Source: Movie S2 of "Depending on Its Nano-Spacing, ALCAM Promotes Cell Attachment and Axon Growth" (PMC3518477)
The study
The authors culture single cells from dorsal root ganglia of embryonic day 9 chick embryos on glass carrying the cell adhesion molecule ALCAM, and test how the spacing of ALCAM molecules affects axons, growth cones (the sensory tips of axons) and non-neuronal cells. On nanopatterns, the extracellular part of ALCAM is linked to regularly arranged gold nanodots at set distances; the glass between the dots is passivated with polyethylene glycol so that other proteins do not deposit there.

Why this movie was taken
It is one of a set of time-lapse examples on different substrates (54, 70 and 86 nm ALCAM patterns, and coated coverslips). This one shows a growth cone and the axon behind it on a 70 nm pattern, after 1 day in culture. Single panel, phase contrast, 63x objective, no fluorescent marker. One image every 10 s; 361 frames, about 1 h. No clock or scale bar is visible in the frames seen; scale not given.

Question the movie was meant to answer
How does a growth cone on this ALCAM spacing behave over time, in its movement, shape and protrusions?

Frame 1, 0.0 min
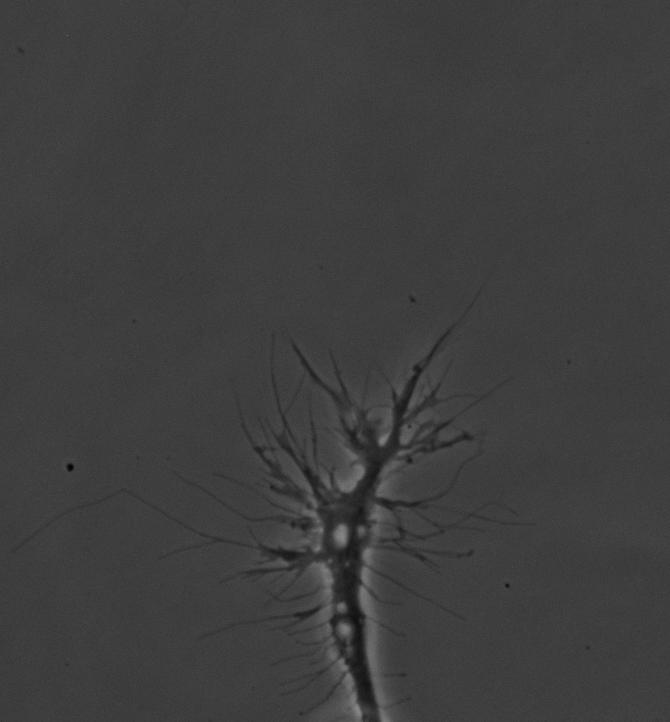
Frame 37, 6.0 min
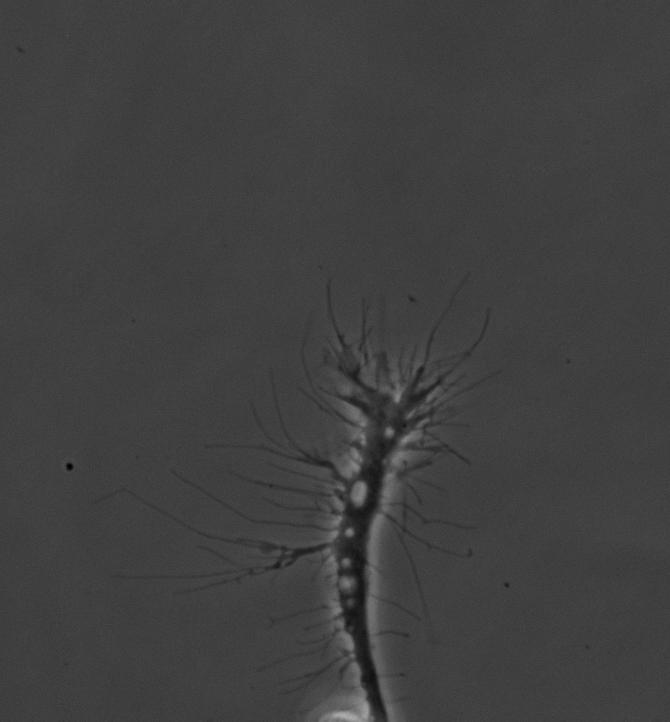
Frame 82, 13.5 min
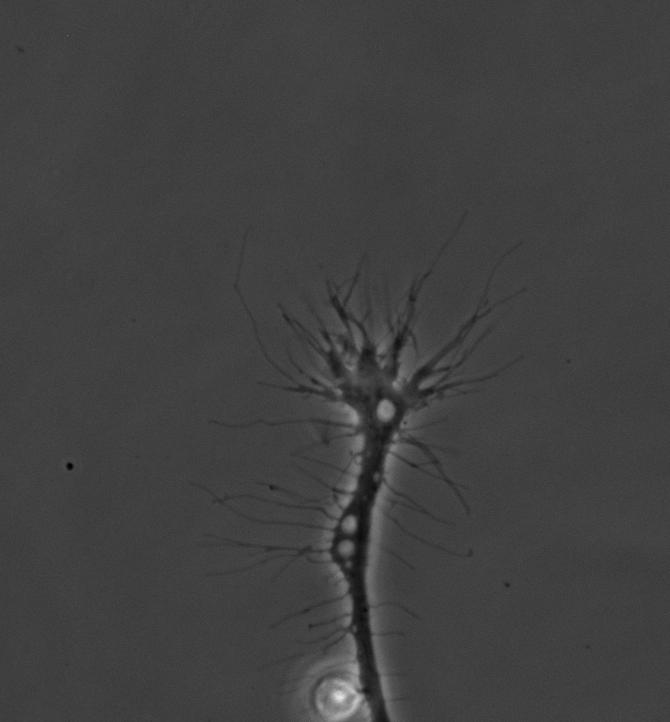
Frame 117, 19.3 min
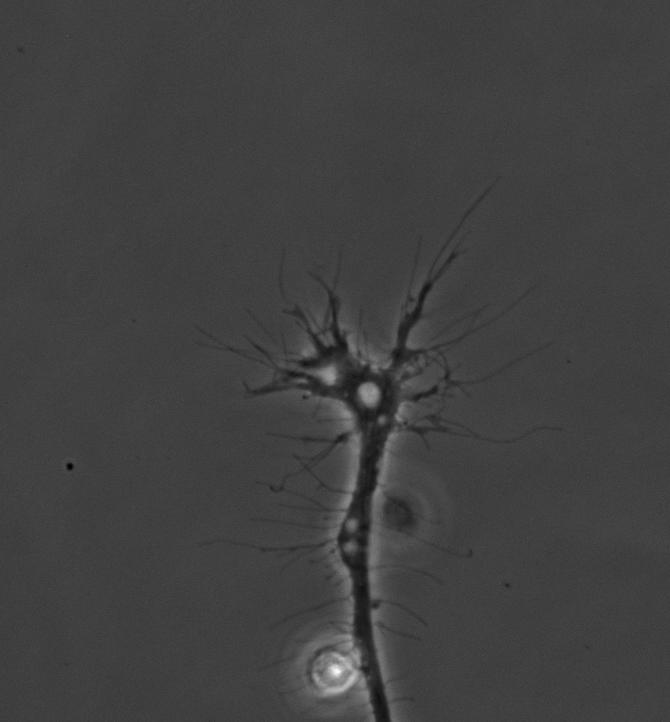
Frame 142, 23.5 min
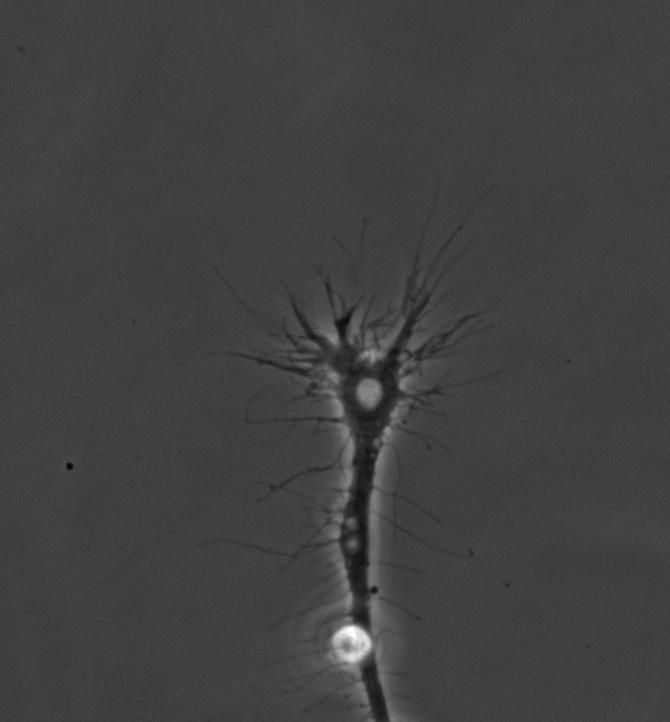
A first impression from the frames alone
The growth cone ends in nearly the architecture it began with, suggesting a repeating leapfrog cycle of about an hour. Seen in frames: at 0.0 min a core holding a large bright body bears side arms on one flank and a thicker forward process ending in a filopodial cone on the other. Within 6 min that core becomes shaft and its body is left behind it. At 60.0 min the layout recurs farther forward: an old core with a large body, a thin remnant arm on the same flank, and a new distal cone on a stem on the other. Between them lie palm, cleft, Y and arm takeover. Established knowledge: growth cones can advance by engorgement and consolidation of one protrusion. Inference: advance on this substrate may occur in discrete jumps, each abandoning the old core as a shaft swelling, rather than by continuous movement. Only one full cycle is visible, so periodicity is a guess.

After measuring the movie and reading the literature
Nerve tip repeats one layout, without hourly clock
The growing nerve tip ends in nearly the layout it started with because one arm took over and the old centre was left behind, but two of four sister movies show about three to four such bursts within the hour, so an hourly cycle is not supported.

What could not be tested comes first. A cycle needs films of several hours, a mechanism needs markers, and a substrate effect needs more than one cone per substrate. Here there is one cone each, filmed for one hour.

The first reader's comparison holds by eye. Frames 1 and 361 share a core with a bright body, weak arms on the left, and a right stem carrying a filopodial cone, shifted forward. Drift of about 2 px and the absence of repeated frames rule out an imaging cause.

Tracking the bright bodies clarifies what happened. The initial body moves forward about 40 px, then falls back, while a second one arrives from behind; both are last detected at about 25 min and the swelling flattens. The body seen at the end is new: it appears at about 6 min in the new cone, grows nearly sixfold and creeps 55 px in 50 min. Late in the film the right arm widens and forms a distal cone as the left thins. Thus one replacement is complete and a second is begun.

An hourly cycle is not supported. The 86 nm cone starts and ends in the same layout, yet has three fast phases, near 6, 29 and 52 min, coinciding with visible takeovers. The 54 nm cone has four, near 4, 17, 37 and 49 min, with at least two visible takeovers. Loss of one arm is also seen on both coated-glass substrates, so four of four sister movies show it in some form, judged unblinded. The behaviour is not confined to 70 nm.

Some measurements go against my reading. In the main movie the front is fastest near 15 min, after the first takeover, so its speed does not mark takeovers. Its leading edge rises fairly continuously. The 86 nm phases are evenly spaced, about 23 min, which a shorter regular cycle would also give. A shaft swelling persists at 86 nm, unlike the one here.

The source paper plots clustered neck positions with long jumps, and advance, pause and retraction, with longer pauses and fewer direction changes on 70 nm. The parts read do not mention arm takeover, bright bodies or core replacement. Filling and consolidation of one protrusion is established growth cone behaviour from general knowledge; the classic papers were not found, and PMC4353455 was not opened.

Conclusion: a real recurrence, best read as ordinary selection and consolidation of one arm. That a new bright body accompanies each replacement rests on one event.

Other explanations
1. Regular cycle of about 1 h: about 3%. For: start and end match in 1 cone. Against: 1 completed takeover, film length sets the apparent period, 3 and 4 bursts in the 86 and 54 nm cones. 
2. Regular cycle of another length (about 20-25 min): about 10%. For: 86 nm peaks about 23 min apart. Against: three peaks in 1 cone; uneven at 54 nm (13, 20, 12 min); about 37 min between the main movie's fast stretches. 
3. Essentially continuous advance, the two layouts matching by chance: about 7%. For: the leading edge rises fairly continuously in the kymograph; main-movie speed peaks do not match takeovers; no chance rate for the layout was measured. Against: the core body stays almost fixed for over 30 min and an arm then extends past it. 
4. Imaging artefact: under 1%. 
5. Sub-claim that each old core remains as a shaft swelling: came out against in this movie (1 of 1 flattened by about 28 min), but a shaft swelling persists in the 86 nm movie to the end, so neither outcome is general.

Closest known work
Nearest paper opened: PMC3518477 (source, read in part). Same: these cells and movies, stepwise advance with pauses and retractions. Left over: the arm takeover, the core left behind, and a new bright body in the new cone (1 completed event). 
Not opened, abstract or its opening only: PMC4353455, The dynamics of growth cone morphology (shape modes over time and their relation to movement; the paper most likely to contain this, unchecked); PMC3911915 (one neurite branch grows while siblings withdraw); PMC8714070 (branches from growth cone splitting collapse soon after forming, mouse hippocampal neurons); PMC5544698 (bulk forward movement of neurite material, chick sensory neurons). 
Recalled leads, not found: protrusion-engorgement-consolidation and branch pruning in Aplysia (Goldberg and Burmeister); growth cone vacuole dynamics (Dailey and Bridgman). Because these were not read, what remains new is uncertain.

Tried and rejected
Per-frame core segmentation was noisy and lost the axon in other movies; discarded. A check returned nothing; a lighter version worked for main, 86 and 54 nm with some dropped points at 54 nm, and was not run on the two coated-glass movies. The automated neck rule was unstable (old core, arms and debris triggered it), so no jump size is claimed. No micrometre scale was derived. No periodicity statistic was run: a few events per cell cannot support one. No numerical layout match, blinded event count or body tracking in other movies was made. Searches mostly missed the classic growth cone papers.

